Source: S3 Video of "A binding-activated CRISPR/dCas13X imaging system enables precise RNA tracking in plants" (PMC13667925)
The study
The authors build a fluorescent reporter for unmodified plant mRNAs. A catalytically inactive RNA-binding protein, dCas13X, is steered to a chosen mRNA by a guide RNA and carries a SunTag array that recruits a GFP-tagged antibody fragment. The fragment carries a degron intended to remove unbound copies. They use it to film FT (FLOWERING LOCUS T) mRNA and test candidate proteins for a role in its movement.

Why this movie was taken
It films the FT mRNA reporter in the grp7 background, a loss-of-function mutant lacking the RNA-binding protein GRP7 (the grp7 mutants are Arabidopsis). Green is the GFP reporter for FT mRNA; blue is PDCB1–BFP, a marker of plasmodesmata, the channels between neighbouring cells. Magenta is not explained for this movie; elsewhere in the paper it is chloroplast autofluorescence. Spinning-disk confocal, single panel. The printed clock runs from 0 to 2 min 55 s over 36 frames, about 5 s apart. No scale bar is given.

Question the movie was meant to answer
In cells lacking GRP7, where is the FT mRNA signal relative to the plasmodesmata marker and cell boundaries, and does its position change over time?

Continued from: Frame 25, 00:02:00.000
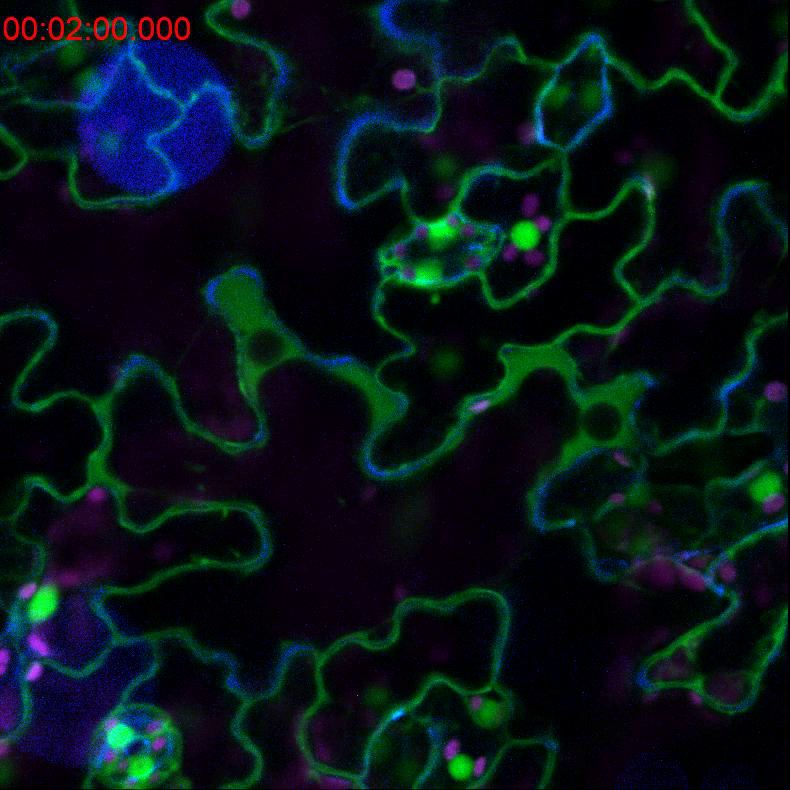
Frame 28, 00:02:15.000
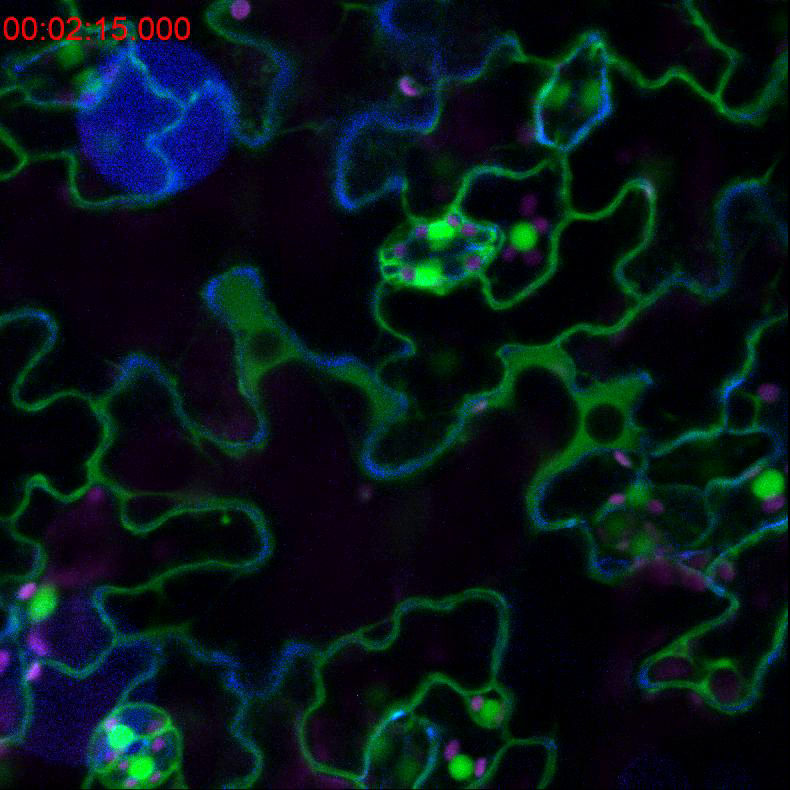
These cells move small reporter-bearing bodies in opposite directions relative to cell edges, which looks more like local cytoplasmic motion than directed delivery to plasmodesmata. In a left-hand lobe, a bead on the upper edge at 120 s slips inward over 15 s and rounds up as a separate speck, while the adjacent wall stays put. The speck below the first stomatal complex instead steps toward the guard cells, mostly between 125 and 130 s, until it abuts their boundary. Mature guard cells are known to lack functional plasmodesmata, so this contact does not suggest FT mRNA export; the guard-cell outline sharpening here also exaggerates the merging. Both could be granules, aggregates or cytoplasmic beads.

In the lower-right lobe, cytoplasm again wraps two compartments joined by a strand, probably through renewed strand remodelling. Focus also shifts: PDCB1-marked wall above the stomatal complex spreads into a sheet, still without matching reporter foci.

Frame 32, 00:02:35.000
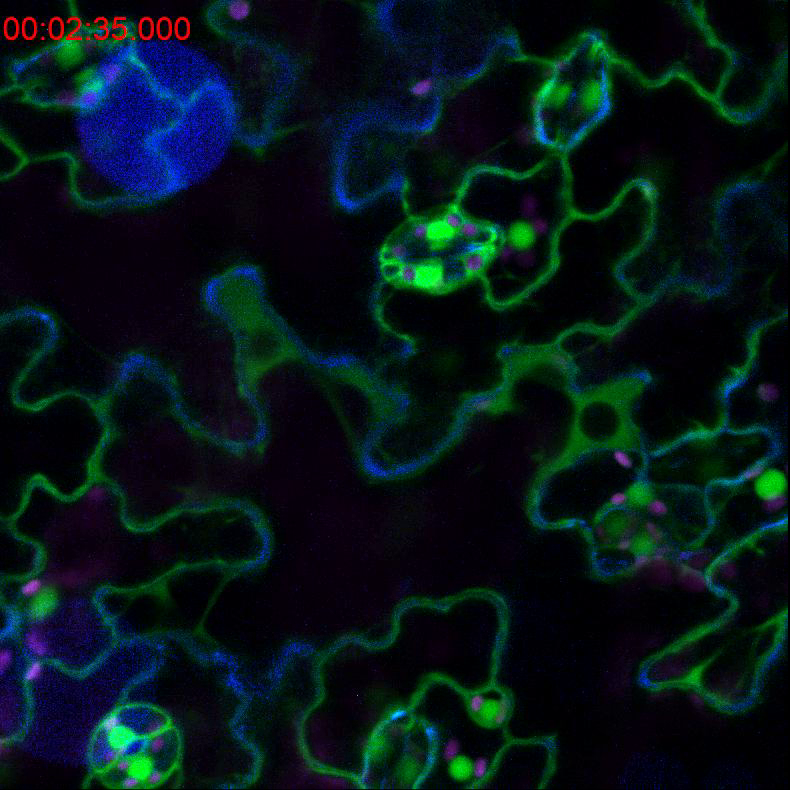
The pavement cells are pulling cytoplasm into new strands across their vacuoles, and the diffuse FT reporter goes with it. In the lower-right lobe, the smaller compartment shrinks and is gone by 155 s, while the other stretches toward the lobe's mouth and opens out. By 155 s the cytoplasm has gathered into a wedge near the lobe tip, with strands running toward the mouth and opposite wall. In a left-hand cell, a thin strand is faint at 140 s, clear by 145 s and bolder by 155 s, joined to a wedge of cytoplasm. Some upper walls blur, but adjacent walls stay steady, so local remodelling, probably actin-myosin driven, fits better than focus alone.

The left-hand speck holds nearly still at 140 s, then draws out into a short streak pointing toward the rounded end of its lobe at 145–150 s and is faint by 155 s. A bead spreading along a fine strand, or one tilting out of the optical section, would look like this; it does not visibly reach the wall. PDCB1–BFP stays fixed without clear matching reporter foci, so cytoplasm this mobile still produces no visible build-up of FT signal at plasmodesmata.

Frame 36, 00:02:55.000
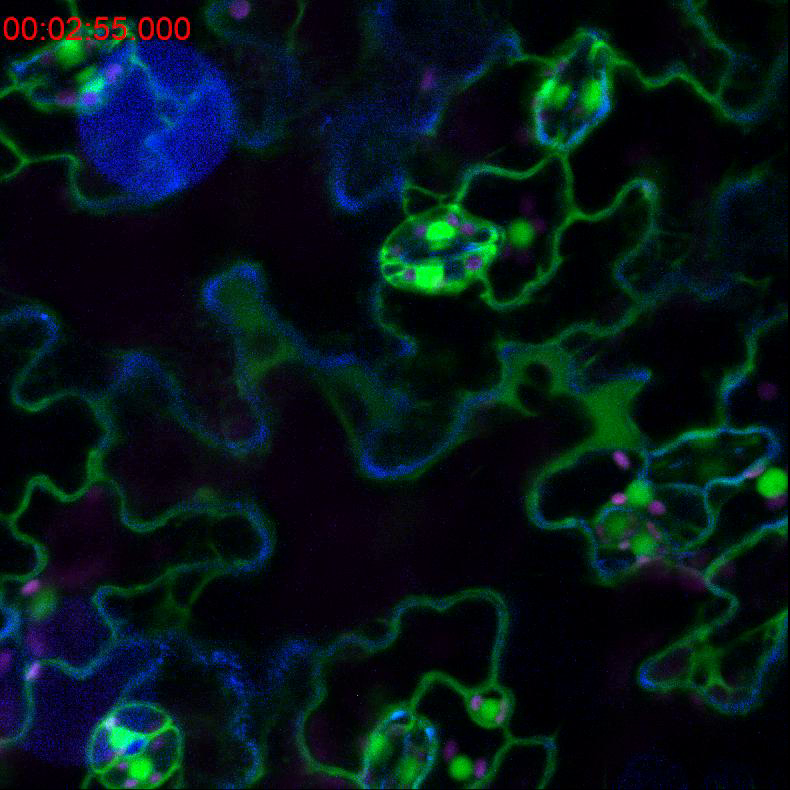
The pavement cells keep remodelling vacuole and cytoplasm to the end. In the broad patch, the long-lived round compartment slides toward the main vacuole from 155 to 165 s, growing fainter, and is gone by 170 s, while a nearby chloroplast and the guard cells hold still. It probably merged with the vacuole or left the optical section, and its mobility suits a vacuolar lobe or vesicle. By 175 s, a cytoplasmic bridge divides the neighbouring bay into two pockets, and the lower-right wedge has opened into a strand mesh. Some upper walls blur, so a small focus shift contributes.

PDCB1-marked dots at lower left sharpen, again without matching FT reporter foci. Over three minutes, reporter stays in probable nuclei and cytoplasm, shifting with local strands. Apart from two small early foci at or beside PDCB1-marked walls, neither of which grew, it shows no build-up at plasmodesmata. This fits a need for GRP7 in targeting FT mRNA there, but proving it requires a matched wild-type comparison, and unbound fragment could mask weak signals.

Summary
These grp7 epidermal cells hold the FT reporter mainly in probable nuclei and in the cytoplasm around large vacuoles, while PDCB1–BFP stays fixed along the walls they share. If the degron works, the reporter marks guide-bound FT mRNA; surviving unbound fragment would look equally diffuse.

Over three minutes the pavement cells reshape their cytoplasm and the reporter moves with it. In the lower-right lobe, strands form a mesh at 85 s, largely disappear by 95 s, re-form, gather into a wedge by 155 s and open again by 175 s. This is probably actin–myosin-driven strand remodelling. In the broad patch, a second compartment replaces cytoplasm between 40 and 60 s, and the round one persists until about 165 s and is gone by 170 s.

A few specks move briefly. One steps away from the guard cells by 10 s, holds until 75 s and probably moves on toward a cell edge at 80 s before disappearing; others shift at 120–135 s. Two small foci start at or beside PDCB1-marked walls around the broad patch. One holds for about 30 s and then blends into the cortical layer; the other dims as a strand grows from it at 35–50 s. Repeated focal shifts, especially at 60 and 120 s, explain many brightness changes and break up particle tracks.

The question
Without GRP7, the FT reporter lies in nuclei and in a mostly smooth cytoplasmic layer along cell edges. It shows no general enrichment at PDCB1-marked plasmodesmata, only the two early foci, which could be FT mRNA or beads of cytoplasm. Its position changes through local cytoplasmic movement, without progressive build-up at walls or visible transfer between cells.

The movie answers this partly. The best evidence is the dotted PDCB1 wall at 35 and 175 s, which lacks matching reporter foci, and the PDCB1-rich lobe with weak reporter at 120 s. The 85 s frame shows bulk redistribution. Wall and cytoplasm blend at this resolution, so weak or brief association could be missed. Earlier work with a different RNA tag reported FT mRNA mainly at plasmodesmata [PMC8761650]. In the paper's other PDCB1–BFP movie, whose file title describes FT mRNA transfer, the reporter also lines the walls, with many rings, rods and beads. Its scale and genotype are not given, and wall foci are not clearly more frequent there, so it cannot serve as a matched control. A role for GRP7 requires matched wild-type and complemented grp7 plants.

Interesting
1. Reporter-free compartments appear, move and disappear within pavement-cell cytoplasm, notably at 40–60 and 155–170 s. They may be vacuolar lobes joining the main vacuole. The first change is still present when focus returns to its starting depth at 60 s, so remodelling is likely; fusion is uncertain. A tonoplast marker, fast z-stacks and actin or myosin inhibitors would test this.

2. Strong signal in the PDCB1–BFP channel outlines some guard-cell pairs, as at 120 s, although mature guard cells usually lack functional plasmodesmata to their neighbours [PMC9917297]. It could be wall autofluorescence, PDCB1 on wall callose, or plasmodesmal remnants. The pattern is clear but its source is not. Plants without BFP, spectral imaging and callose staining would separate these possibilities.

3. Guard and pavement cells keep strong reporter in probable nuclei throughout. This could reflect retained FT transcript, or reporter protein entering nuclei independently of it. FT mRNA is described as produced in phloem companion cells [PMC8761650], so epidermal signal needs an explanation, such as an FT transgene or unbound reporter. I am fairly confident of the location but not the cause. A nuclear marker, a non-targeting guide, plants without the target and single-molecule FISH would test this.

